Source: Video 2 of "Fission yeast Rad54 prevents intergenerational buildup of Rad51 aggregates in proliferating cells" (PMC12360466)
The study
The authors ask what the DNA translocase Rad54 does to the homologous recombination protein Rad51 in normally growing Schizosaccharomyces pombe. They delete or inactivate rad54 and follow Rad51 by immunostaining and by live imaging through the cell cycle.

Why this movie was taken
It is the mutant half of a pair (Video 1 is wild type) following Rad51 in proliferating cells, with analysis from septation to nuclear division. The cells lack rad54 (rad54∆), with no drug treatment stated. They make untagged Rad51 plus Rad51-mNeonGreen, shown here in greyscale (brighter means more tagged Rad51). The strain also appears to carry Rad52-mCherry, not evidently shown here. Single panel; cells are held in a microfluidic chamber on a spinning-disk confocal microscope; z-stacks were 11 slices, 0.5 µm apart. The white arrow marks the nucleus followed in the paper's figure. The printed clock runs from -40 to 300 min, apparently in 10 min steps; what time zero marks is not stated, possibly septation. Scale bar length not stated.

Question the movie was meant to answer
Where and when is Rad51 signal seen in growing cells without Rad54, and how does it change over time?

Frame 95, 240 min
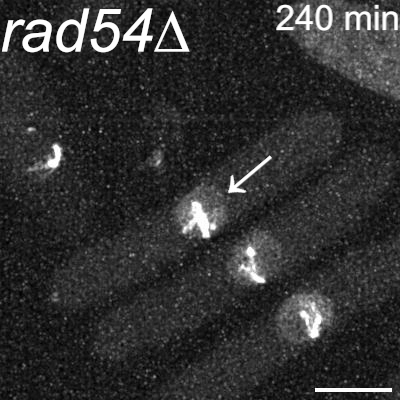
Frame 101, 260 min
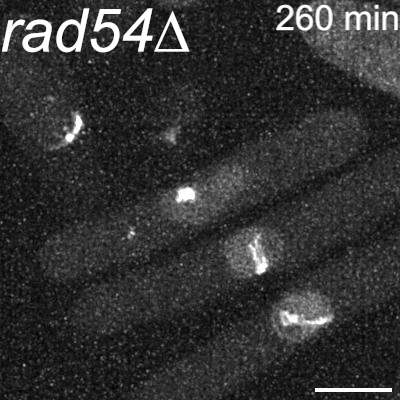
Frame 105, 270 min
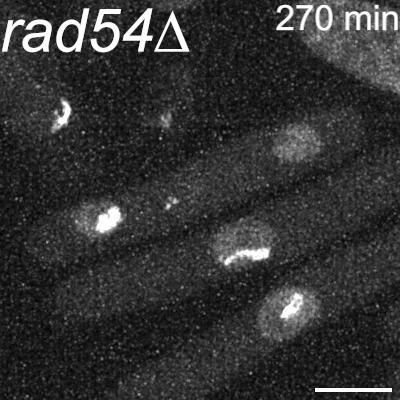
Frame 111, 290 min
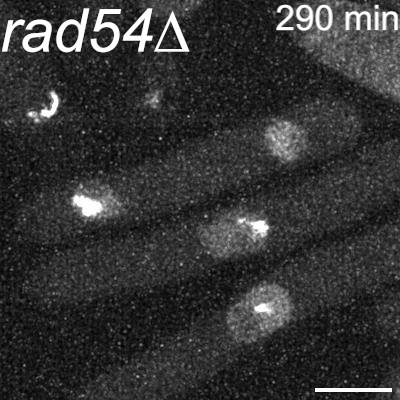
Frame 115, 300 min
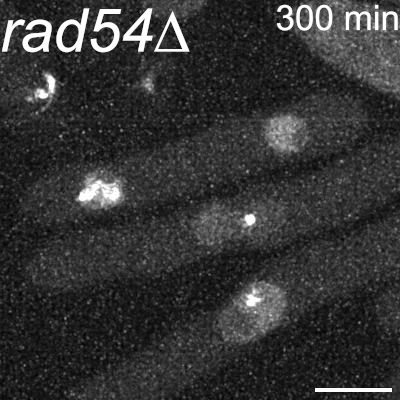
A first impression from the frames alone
Rad51 filaments abruptly collapse into a compact body at nuclear division and reopen afterwards. In both nuclei an extended Rad51 figure becomes a single compact body within one 10 min step, just as the diffuse nuclear signal elongates. The arrowed body is a two-lobed bar again at 270 min and a multi-stranded arch at 300 min. Two independent divisions repeating this suggest a mitosis-linked event. Chromosome condensation could pack DNA-bound filaments, or mitotic kinase activity could partly disassemble Rad51 before reloading. Packing alone should conserve signal, whereas the sister's spot looks small enough that some loss is possible.

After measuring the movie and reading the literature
Rad51 clumps shrink, then reopen, at nuclear division
In yeast cells lacking Rad54, threads of the repair protein Rad51 shrank into one small clump in both nuclei seen dividing with them, and in the one that could be followed the clump then spread out again in the daughter nucleus; whether material is lost or only packed is not settled.

What cannot be tested comes first: the movie has no chromatin or spindle marker, its signal is clipped, and frames are 10 min apart. The cause of any shape change at division is therefore inference.

Without Rad54, Rad51 builds up in fission yeast nuclei as bright threads that reshape in every frame. In 2 of 2 nuclei that divided carrying such threads, the threads ended as one small body. In the arrowed nucleus area fell from 471 to 210 pixels in the step at which the nucleus elongated, below anything in its previous 100 min; in the inheriting daughter it then grew to 402 and 575 pixels. The other daughter kept only diffuse signal. The sister nucleus shrank over 30 min, to 93 pixels in a dumbbell-shaped nucleus, so the change was abrupt in only 1 of 2. Its movie ends there, so reopening is seen in 1 of 1 nucleus that could be followed.

Several measurements weaken a strict link to division. A third nucleus became equally compact without having divided. Early foci are just as small. One interphase step reduced area to 0.59 of its value, against 0.44-0.45 at division. Wild-type cells have no body at division to compare.

Packing or loss? The movie barely helps: the lower-bound intensity falls to 0.46-0.47 at division, but also to 0.55 once in interphase. The paper's plots rest on raw 3D images. They show a drop in the last bin for this very nucleus and terminal drops in the five brightest dividing cells of another null data set. Two bright dividing cells in Fig 4D show no clear drop. All were read by eye. Partial unloading together with packing is the best reading, at about even odds. A late-G2 decline that allows division, pure packing and single-view reshaping all remain possible.

The source paper shows the event without discussing it in the passages read. The strip of this nucleus ends on the compact dot. A rad54-ts cell goes from a dot at division to dispersed threads in its daughter, and another null cell is clumped at division. Fig S11 was not opened. The nearest outside paper opened reports complete clearance of Rad51 foci before mitosis in vertebrate cells, through Brca2.

What is left as new is modest: a description of compaction and reopening, and an unremarked intensity drop, which would make division an incomplete reset of Rad51 bodies if it holds in more cells.

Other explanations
1. Pure packing by chromosome condensation, signal conserved: probability about 0.2. For: timing at 2 of 2 divisions, and Fig 4D #24 and #25 without clear drops. Against: drops in Fig 4D #19 and 5 of 5 bright Fig 7D rows.
2. View, focus, rotation or clipping with fast interphase reshaping: about 0.15. For: the figure changes every frame; interphase area ratio down to 0.59; single view. Against: 2 of 2 divisions, plus compact bodies in 2 paper cells.
3. Late-G2 decline that permits mitosis, rather than an effect of mitosis: about 0.15. For: the sister and third nuclei shrink 10-30 min before visible division, and wild-type foci vanish about 65 min before mitosis. Against: the arrowed body was large at 240-250 min and regrew at once.
4. Part of the body goes to the other daughter: very unlikely; that daughter has only diffuse signal at 270-300 min.

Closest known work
PMC12360466 (source, opened): shows and plots the event in the same nucleus; describes only persistence, inheritance and growth. Left as new: a description of compaction and reopening, and the undiscussed terminal intensity drop.
PMC2719694 (passages opened), nearest outside paper: vertebrate cells dissolve Rad51 foci before mitotic entry, linked to the CDK-regulated Brca2 C-terminus; no mitotic nuclei with foci. Same: Rad51 loss tied to mitotic entry. Differs: complete clearance, Brca2 mechanism, no regrowth in daughters. Fission yeast has no Brca2 (established knowledge).
PMC10216663 (passages opened): budding yeast unable to disassemble Rad51 filaments (srs2 rad54) form mitotic bridges; no live Rad51 shape through mitosis in the passages read.
PMC13563089 and PMC6028546 (abstract openings only): elongated RAD51 foci in live human cells; live mitotic condensation in fission yeast.

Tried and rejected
Total intensity from the movie: unusable because of clipping and probable projection; the clip-aware lower bound also nearly halved once in interphase (third nucleus, 0.55). Threshold 130 rejected because it picked up diffuse nuclear signal. Splice or duplicate artefact: only ordinary repeats of 35 time points. Wild-type control: no body at division. "Within one 10 min step in both" rejected for the sister. "Small size occurs only at division" rejected (early foci, third nucleus). Diffuse nuclear dimming at division is slight (89 to 85; 93 to 82), so nothing is built on it. The literature search is not exhaustive; one query returned mostly unrelated papers.

